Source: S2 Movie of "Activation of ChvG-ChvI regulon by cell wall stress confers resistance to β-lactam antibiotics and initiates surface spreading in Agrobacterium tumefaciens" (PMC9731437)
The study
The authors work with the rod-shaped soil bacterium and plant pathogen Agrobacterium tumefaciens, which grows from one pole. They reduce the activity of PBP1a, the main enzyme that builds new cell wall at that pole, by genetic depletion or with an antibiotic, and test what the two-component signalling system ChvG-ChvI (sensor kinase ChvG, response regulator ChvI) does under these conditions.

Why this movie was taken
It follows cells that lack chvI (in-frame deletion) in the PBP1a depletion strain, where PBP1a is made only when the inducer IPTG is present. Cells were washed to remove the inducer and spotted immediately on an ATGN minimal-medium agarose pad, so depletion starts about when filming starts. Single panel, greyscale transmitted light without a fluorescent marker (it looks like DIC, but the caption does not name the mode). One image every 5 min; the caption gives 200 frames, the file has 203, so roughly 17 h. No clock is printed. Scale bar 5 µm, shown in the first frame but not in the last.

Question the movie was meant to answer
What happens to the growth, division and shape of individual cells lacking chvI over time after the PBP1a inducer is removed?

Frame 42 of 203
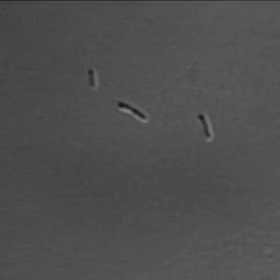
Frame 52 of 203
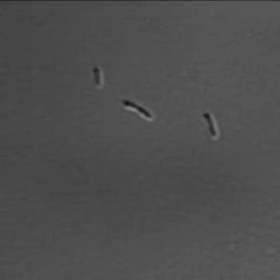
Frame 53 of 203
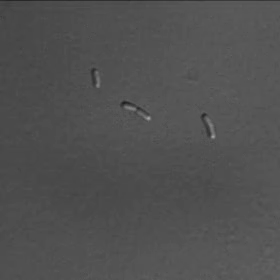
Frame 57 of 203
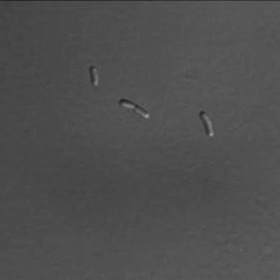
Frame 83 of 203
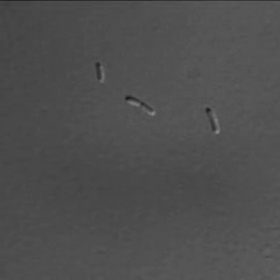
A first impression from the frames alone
Arrest lasts more than 13 h without widening, bulging or visible lysis. Seen in frames: once growth stops, cell outlines, width and most contrast stay constant to the end. Known from other work: PBP1a-depleted Agrobacterium with ChvI becomes shorter and wider over successive divisions. Inference: the shape defect of PBP1a loss may need continued growth, which these cells do not have. Wall cutting and volume increase would then have fallen along with synthesis. The alternatives are early death inside an intact wall, or a reversible dormant state. ChvI could therefore be what permits the growth that reveals the shape defect, and not only a protector against it.

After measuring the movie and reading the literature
Stalled cells stay intact and unwidened for hours
Three of three filmed bacteria lacking the regulator ChvI stopped growing within about three hours of losing the inducer for their main wall-building enzyme (one never grew) and then showed no marked widening and no visible bursting for about 14 hours, but the film cannot show whether they were alive, why they stopped, or whether ChvI made any difference to bursting.

Agrobacterium builds its wall mainly at one pole with PBP1a. When PBP1a runs out but ChvI is present, cells keep dividing and become shorter and wider over generations (PMC8546619). This film asks what happens without ChvI. The tests that would settle the reader's interpretation (viability dye, inducer add-back, a wall-synthesis probe, a filmed +IPTG control) do not exist here, so the interpretation stays open.

What is seen, in 3 of 3 cells from one field. Two cells elongate by about 26% and 15% and stop, one by frame 16-20 and the other by 24-35; the third never grows. Arrest thus begins before the reader's frame 42. The swelling before frame 53 is defocus, because it vanishes in one frame. From frame 53 to the end none of the three widens, on a measure that detects an imposed 10% stretch. Against this, the two cells that grew read about 4% wider than in the first frames, under different focus, so a small early widening remains possible; the published change of roughly a quarter does not. One cell keeps a constriction that never resolves.

No cell visibly lyses. S1, with ChvI present, shows what lysis looks like: five cells lose 56-73% of their contrast in one ten-minute step and leave lasting rod-shaped ghosts. In S2 the largest one-frame fall is 11%, at the refocus, and the drift after frame 53 is 7-10%. The paper cites this movie for 'growth arrest and cell lysis'; the first is visible, the second is not in these three cells. This is not evidence that ChvI loss lowers lysis: at the S1 rate only 0.65 events were expected, and seeing none has probability 0.52.

What is inferred. Cells that neither grow nor divide do not pass through the generations over which the shape defect builds up. That is ordinary, and it does not show that ChvI permits the defect or that wall cutting fell. Death in an intact wall and dormancy look alike; five-log killing of chvI mutants by cefsulodin favours death, by analogy. Growth of at most 1.3-fold cannot dilute PBP1a much, so turnover, prior fragility or handling damage must be considered, and the cell that never grew keeps handling damage open. Fig S6A shows broad, granular and bent or branched depleted cells at 16 h, so the unchanged shape holds for these three cells only.

What is left as new is small: timing, intact outline and a mismatch with one phrase of the text. The decisive test is inducer add-back with a membrane-integrity dye on many cells.

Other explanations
1. Early death inside an intact wall (about 50% as the physiological state; compatible with the account above). For: no recovery in 3 of 3; cefsulodin lowers viability of chvI and chvG mutants by five orders of magnitude and stops delta-chvI growth within an hour. Against: no dye; contrast falls only 7-10% after frame 53.
2. Regulated or reversible dormancy (about 15%). For: optically intact for about 14 h. Against: the cefsulodin plating, which is a different strain and treatment.
3. Handling, pad or light damage (about 20%). For: 1 of 3 cells never grew; frames every 5 min, twice as often as S1; no filmed +IPTG control. Against: +IPTG delta-chvI makes a microcolony in S6A; S1 cells grow after the same wash.
4. Optical artefact. Hidden lysis below 5%; hidden widening under 10% is not excluded (about 20%); widening of 25% is excluded by the stretch test.
5. Wall cutting falling with synthesis (the reader's mechanism): untested.
6. Lower lysis without ChvI: not supported, 0 of 3 is what the S1 rate predicts (P = 0.52; Fisher 5/65 against 0/3 P = 1.0).

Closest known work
Nearest: PMC9731437 (source, opened): same movie and arrest. Left over: quantified timing, no widening after arrest, and no visible lysis in 3 of 3, against its wording.
PMC8546619 (opened): PBP1a depletion with ChvI present, shorter and wider cells over generations; no chvI deletion. Its PBP3a/PBP3b-deficient cells swell at midcell before lysing, unlike the stalled constriction here.
PMC9731502 (opened): Caulobacter delta-chvI has reduced growth and viability on mecillinam, cefsulodin and moenomycin; no single-cell arrest in the passages read.
PMC10350831 (opened): E. coli envelope grows with biomass after wall insertion stops, until sudden lysis; supports coupling of envelope expansion to growth, but those cells do not arrest first.
PMC4401780 and PMC9239154 (abstracts only): Gram-negative cells surviving wall inhibition without lysis; the Vibrio cells lose rod shape.

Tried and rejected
First segmentation printed nothing, redone. Widening in frames 20-52 rejected as defocus. Area/length width rejected as a shape test because it fell in S1 as cells rounded. Distance-transform and profile widths (after a script error) moved only from 11.0 to 11.2 and 9.5 to 10.0 px in S1 and are confounded there by touching cells, so S1 is a weak shape control; a synthetic stretch was used instead. The idea that ChvI loss reduces lysis rejected on counts. Slow contrast loss as lysis rejected against S1 events. Late shortening of the middle cell (37.5 to 36.6 px) not claimed, within focus effects. S1 after frame 33 excluded: brightness jump, then another field at frame 38. S6A widths not measured: panel scale unconfirmed.

